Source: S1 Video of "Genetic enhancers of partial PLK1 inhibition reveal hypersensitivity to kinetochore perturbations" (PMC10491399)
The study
The authors partially inhibit the mitotic kinase PLK1 with low doses of drugs such as BI2536 in human cells, search genome-wide for genes that modify the effect, and film cells depleted of selected gene products (KIF18A or SKA1) by siRNA, with or without the drug.

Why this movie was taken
It is the control of the live-imaging series. hTERT RPE-1 cells (human retinal pigment epithelial line) received non-target siRNA and DMSO only. Histone H2B-GFP (green) marks DNA/chromosomes; α-Tubulin-mRFP (magenta) marks microtubules. Single panel, spinning-disk confocal, 40X oil objective, one image every 5.5 min, played at 3 frames per second. The printed clock runs from -11.0 to 181.5 min; time zero is nuclear envelope breakdown of the followed cell, judged by tubulin entering the nuclear area. No scale bar is given. The frames carry no treatment label, so the treatment is taken from the caption and file order.

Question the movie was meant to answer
How does a control cell progress through mitosis, and with what timing?

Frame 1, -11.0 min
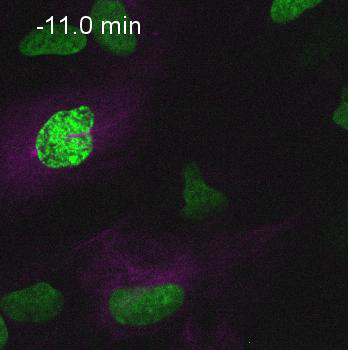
These are RPE-1 cells, a non-transformed human epithelial line, and the followed cell is preparing to divide. In mitosis, chromosomes condense, the nuclear envelope breaks down, and microtubules from two centrosomes capture kinetochores and align the chromosomes. The spindle checkpoint delays anaphase until kinetochores are attached. From other work, PLK1 promotes centrosome maturation, kinetochore attachment and cytokinesis, while SKA1 stabilises attachments and KIF18A damps chromosome movements. With non-target siRNA and DMSO, this cell should set the baseline timing against which those perturbations are judged.

Eleven minutes before envelope breakdown, the cell is in prophase. H2B-GFP shows its chromatin gathered into coarse, bright clumps and threads, whereas neighbouring interphase nuclei are smoother and dimmer; some of that brightness may reflect differing reporter expression. The envelope still works as a barrier, since the chromatin keeps a sharp outline and tubulin stays largely in the cytoplasm. The tubulin streak reaching into the nucleus from its notched side probably lies in a fold of the envelope, where microtubules may be pushing or pulling on it. A small tubulin focus against the opposite side is probably a centrosome. If another sits near the notch, the pair has already separated, but this frame doesn't resolve that. No spindle has formed yet.

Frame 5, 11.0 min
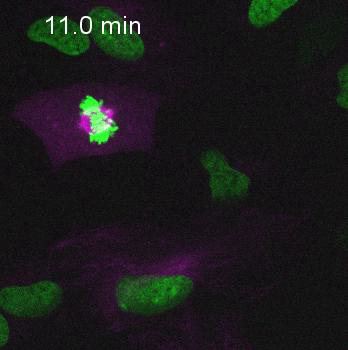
The cell has gone from prophase to late prometaphase, building a bipolar spindle and gathering its chromosomes into a plate within 11 minutes of envelope breakdown. Condensation came first: by -5.5 min the chromatin had resolved into separate clumps and the nuclear notch was fading. Two tubulin foci then lay against the nucleus, one at its edge and one over its middle, so the centrosomes had probably separated before the envelope opened. At time zero tubulin lay among the chromosome threads and both foci had brightened, so the barrier had gone and microtubules could reach kinetochores. By 5.5 min two tubulin-rich poles faced each other across the chromosomes, and by 11 min the chromosomes formed a ragged band between them, consistent with capture and congression by microtubules and motors. The plate isn't tight yet, so the checkpoint is probably still active.

The remaining cytoplasmic tubulin is diffuse, as expected when interphase microtubules disassemble and feed the spindle, and the cell's margins have drawn in. A separate small tubulin spot sits out in the cytoplasm from -5.5 min. It coexists with both pole foci, so it is probably not one of the two spindle-pole centrosomes.

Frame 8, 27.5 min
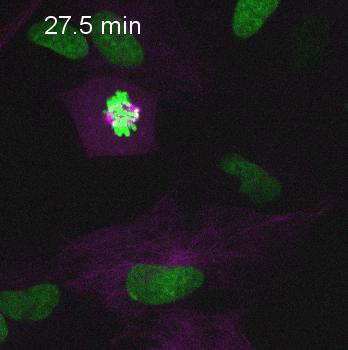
The cell is still held before anaphase at 27.5 min, with a bipolar spindle whose chromosome plate tightened and then loosened. H2B-GFP remains one mass between two tubulin-rich poles. The band is narrowest around 16.5 min, at about 60% of the spindle's length, then broadens along the spindle axis to about 80%, with gaps inside it and chromatin overlapping tubulin near the poles, while the spindle itself keeps its length. Sister chromatids have not parted into two sets, so this is not anaphase. Some chromosomes are probably still being captured, oscillating or correcting their attachments, and even a few unattached kinetochores would keep the checkpoint inhibiting APC/C. A slight tilt of the spindle could also make the plate look wider without visibly shortening the spindle.

Meanwhile the cell's trailing corners retract, consistent with continued mitotic rounding, though it isn't yet a sphere. Its cytoplasmic tubulin stays diffuse, whereas the interphase neighbour keeps microtubule fibres around a focus beside its nucleus.

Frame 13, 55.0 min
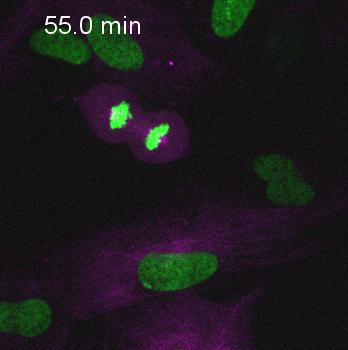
The cell has satisfied its checkpoint, separated its sister chromatids and begun cytokinesis. At 33 and 38.5 min chromatin still overlapped one pole. By 44 min it formed a more even, though still broad, band between both poles, consistent with the last chromosomes congressing. By 49.5 min two sets had parted, their arms trailing toward each other, so anaphase began 44 to 49.5 min after envelope breakdown. APC/C had presumably triggered securin and cyclin B destruction, letting separase cut cohesin. That is about twice the roughly 20 min reported for gently lit RPE-1 cells, and strong illumination is known to prolong their mitosis (PMC10620154). Yet a control-siRNA cell given BI2536 in the same study, described by the authors as normally timed, separates its sisters at 38.5 to 44 min, so this cell is only slightly slower than that one.

By 55 min the sets lie farther apart and are compact, with no chromatin bridge visible. A furrow has pinched the cell into two rounded lobes, probably through a RhoA-driven actomyosin ring positioned by the central spindle, where PLK1 normally helps activate Ect2. Faint tubulin in the neck may be those midzone microtubules; the daughters are still joined.

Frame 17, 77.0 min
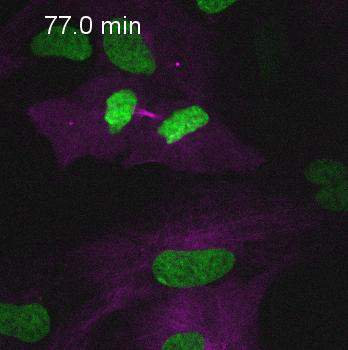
The cell has moved from furrowing into telophase, and the daughters are rebuilding interphase form while still joined by a microtubule bridge. By 60.5 min the midzone microtubules formed a bright bundle through the neck, probably gathered as the actomyosin ring closed and held by crosslinkers such as PRC1. The bundle bends at 66 min, dims, then is straight and bright again at 77 min, so the bridge may be slackening, tightening or shifting in focus. It is continuous, so abscission isn't visible yet.

The chromatin stays compact until 60.5 min, then its area more than doubles by 77 min while H2B-GFP grows dimmer and smoother, as decondensation spreads the same histones through more volume. Falling CDK1 activity probably permits this and envelope reassembly, though no envelope marker is present. Tubulin lingers on the polar side of the chromatin, clearly in both daughters until 71.5 min and still faintly in one at 77 min, consistent with remnants of the spindle poles. Meanwhile both daughters flatten and extend corners away from each other, reversing mitotic rounding, probably as they re-adhere. A compact tubulin spot, like the one in the mother's cytoplasm before anaphase, stands out in one daughter at 77 min.

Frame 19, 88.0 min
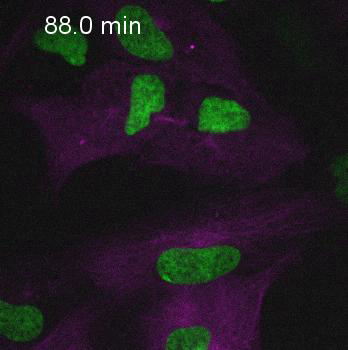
The daughters are returning to interphase, enlarging their nuclei and rebuilding microtubule arrays while a bridge still joins them. H2B-GFP becomes dimmer and more even, with no ragged chromosome ends by 88 min, consistent with continued decondensation and nuclear import through a reformed envelope. The nuclei aren't yet smooth ovals: one is deeply indented where it faces the bridge, perhaps because the envelope closed around an uneven chromosome mass or microtubules press on it.

Fibrous tubulin patches spread beside both nuclei, faintly by 82.5 min and more clearly by 88 min, probably centrosome-based arrays that now organise the cytoplasm. In one daughter the patch lies where polar tubulin lingered, which fits growth from the old spindle pole. The compact spot farther out in the other daughter is therefore less likely to be its main centrosome.

The bridge is brightest at 82.5 min and drops to about a fifth of that peak at 88 min, yet it can still be traced between the daughters. It dimmed and recovered once before, at 66 to 77 min, so one faint frame doesn't show disassembly; it may be partly out of focus, and no cut is visible.

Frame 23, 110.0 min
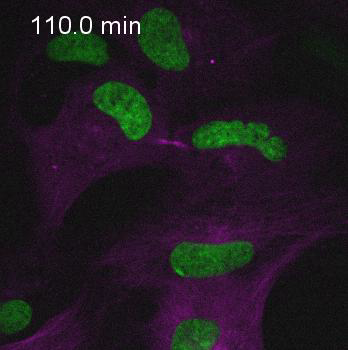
The daughters are entering early G1 while still joined, and their young nuclei are being remodelled in different ways. One loses its tapering tail between 93.5 and 104.5 min and becomes a smooth bean, its concave side facing its tubulin array, where microtubules and their motors probably press on the envelope. Its sister stretches away from the bridge and becomes lobed from 93.5 min; by 110 min the far lobe is joined by a narrow neck, so it isn't a separate micronucleus. The envelope may have closed around unevenly gathered chromosomes, or cytoskeletal forces may be deforming a still-soft lamina. Chromatin-poor patches, clearest in the bean-shaped nucleus, are probably re-forming nucleoli.

The bridge's tubulin brightens at 93.5 min, fades at 99 min and is bright again at 104.5 and 110 min. Such rapid loss and recovery fits a bridge moving through the focal plane better than disassembly. Abscission still isn't visible, about an hour after anaphase.

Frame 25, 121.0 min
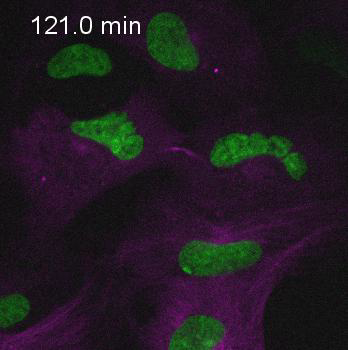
The young G1 nuclei are still soft enough to be folded, and the smooth daughter nucleus now crumples abruptly. It dents around its tubulin array by 115.5 min. By 121 min it has a tapered end, a scalloped far side and a bright rim around one lobe, probably where envelope and chromatin fold over each other. Meanwhile this daughter's margin draws back from the neighbour above it and spreads outward elsewhere, so lost stretch or cytoskeletal pushing may be wrinkling a still-immature lamina. Because this nucleus was smooth first, uneven envelope closure can't readily explain its folds, which makes mechanical deformation likelier in the sister too.

The sister bows around its own faint tubulin array, and its lobes become more distinct. The far lobe hangs by a very narrow link; whether it stays connected isn't resolved.

The bridge kinks at 115.5 min, then forms a thinner, smoother arc, consistent with the daughters slackening and pulling it as they move. Abscission still isn't visible.

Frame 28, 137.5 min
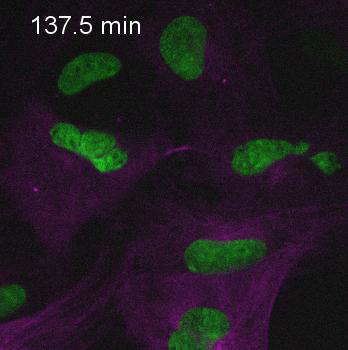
The daughters' nuclei are dividing into lobes rather than recovering a smooth outline. In the crumpled nucleus, the scalloped edge smooths as it elongates, leaving three rounded lobes divided by clefts by 137.5 min. Chromatin remains brightest in the lobe nearest the bridge, probably where folds overlap. The envelope may be creasing between stiffer regions, or cytoskeletal bundles may be constricting it.

In the sister, the narrow link thins at 126.5 min, and from 132 min a gap with almost no H2B-GFP separates the far lobe, while the middle lobe shrinks to a bud on the main nucleus. The lobe may have become a micronucleus-like body, though a chromatin-poor or out-of-focus tether could remain. It arose by stretching a joined nucleus, so it isn't simply a chromosome left behind in anaphase. The sister's tubulin array lies against the concave side of the main nucleus, short of the gap, so it could bend or pull the main nucleus but isn't seen cutting the neck.

The bridge straightens and tilts, and its visible part shortens slightly as the two nuclei move apart. Its ends fade out before either nucleus, so abscission remains unresolved.

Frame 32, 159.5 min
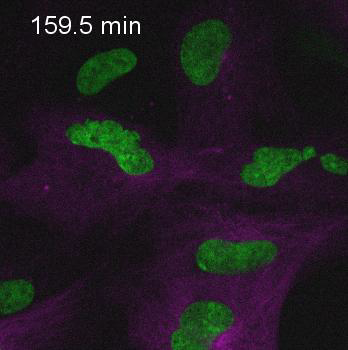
The daughter nuclei are still being remodelled, and the clefts in the crumpled one prove reversible. They deepen by 143 min, then open out from 148.5 min into a bent, continuous mass. By 159.5 min fine scallops line the side away from the main tubulin-rich cytoplasm, while the opposite side stays smoother. Changing cytoskeletal load on slack, immature envelope probably moves the folds; smoother neighbouring nuclei argue against a field-wide effect.

The sister's main nucleus becomes notched and angular, but its bud persists and the far lobe stays apart by a chromatin-poor gap, supporting a micronucleus-like body without excluding a thin tether.

Meanwhile the crumpled daughter withdraws its lower extension, and by 154 min a broad, tubulin-containing process reaches toward its sister. Bridge tubulin is thin at 143 min, brightens a little at 148.5 min, and is a short, faint remnant by 159.5 min. Its microtubules may be disassembling around abscission, but it has faded and recovered before, so severing remains unproven.

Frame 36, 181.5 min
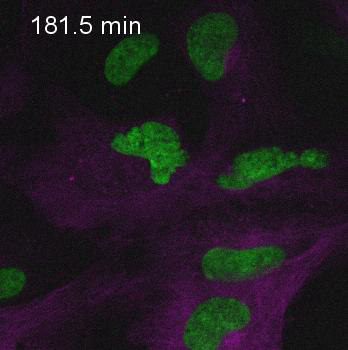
The daughters, now in early G1, move back toward each other while their nuclei are still deforming. The distance between the nuclei falls by about a third from 159.5 min, mostly because the crumpled one shifts toward its sister. It bends from a long band into a compact hook: its rounded end lobe narrows and scallops move to the side facing the sister, while the upper margin becomes a smooth dome by 181.5 min. Folds that shift this way still fit changing cytoskeletal load on slack envelope.

The sister's main nucleus tapers toward its twin. From 165 min the gap to its far lobe begins to close, and the lobe abuts the bud by 181.5 min, which makes a separate micronucleus-like body less certain. A thin tether may have persisted, although touching or overlapping envelopes would look the same.

The bridge remnant arches at 165 min and curls by 170.5 min, as expected if tension is gone. At 176 min a short tubulin rod, probably the same remnant, lies against the sister's nucleus, and only a faint streak is left there at 181.5 min. No tubulin link to the crumpled daughter is visible by then, which makes abscission plausible but unproven. The firm baseline from this one cell is anaphase 44 to 49.5 min after envelope breakdown and furrowing by 55 min; nuclear recovery remains incomplete at three hours.

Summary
RPE-1 cells divide by condensing their chromosomes, opening the nucleus to microtubules, aligning chromosomes on a bipolar spindle, and separating sisters once the checkpoint is satisfied. Here H2B-GFP showed prophase condensation at -11 min. Two tubulin foci, probably the separated centrosomes, lay against the nucleus at -5.5 min, and tubulin entered the nuclear area at 0. Two spindle poles faced each other by 5.5 min and a ragged chromosome band formed by 11 min. The band narrowed near 16.5 min, loosened by 27.5 min and became more even by 44 min, probably as late attachments were made or corrected. Sister sets had parted by 49.5 min, and a furrow had formed by 55 min. Midzone microtubules became a bridge by 60.5 min, while chromatin decondensed and the daughters re-spread. By 88 min both were rebuilding interphase microtubule arrays. One nucleus became lobed from 93.5 min and the other folded from 115.5 min; both stayed misshapen at 181.5 min. The bridge's tubulin flickered, then dwindled to a remnant beside one nucleus; no cut was seen.

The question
The movie answers this partly. This control cell completes bipolar spindle assembly, chromosome segregation and furrowing in order. Anaphase begins 44 to 49.5 min after envelope breakdown, the precision set by the 5.5 min interval. The 0, 44, 49.5 and 55 min frames define that timing. Metaphase onset is uncertain because the plate tightens and then loosens, and a slightly tilted spindle could mimic this. Abscission time is also unresolved. One cell cannot establish normal timing or its spread. It is slower than the roughly 20 min reported for gently lit RPE-1 cells (PMC10620154), but close to the 38.5 to 44 min of the study's control-siRNA cell with BI2536, which the authors call normal. The conditions of these films may therefore lengthen mitosis generally.

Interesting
1. Both daughter nuclei deform after decondensing. The bean-shaped one crumples around 121 min and its folds keep moving, suggesting cytoskeletal load on an immature lamina (moderately sure). Film lamin and actin markers while acutely inhibiting myosin or depolymerising microtubules.

2. The sister nucleus's far lobe separates by 132 min and abuts the bud again by 181.5 min. It could be a tethered lobe or a micronucleus; I can't tell which. Two control-siRNA cells filmed with BI2536 in the same study also make daughter nuclei with lobes joined by narrow necks, and the authors describe one of them as free of micronucleation, so a tethered lobe is a reasonable first guess. Z-stacks with lamin and import markers, plus photobleaching one lobe to test exchange, would distinguish them. Many undrugged control cells, including low-light ones, would show how common this is and whether it follows slow mitosis or light exposure.

3. A compact tubulin spot sits away from the spindle poles in the mother from -5.5 to 38.5 min, and one daughter has a similar spot, away from its microtubule array, from 77 to 181.5 min. A neighbour has one from 0 min. If the mother's and daughter's spots are the same, it predates this division and can't be its midbody; it could be an inherited midbody remnant, a ciliary structure or a tubulin aggregate (low confidence). Stain for MKLP1, ARL13B and γ-tubulin after filming.

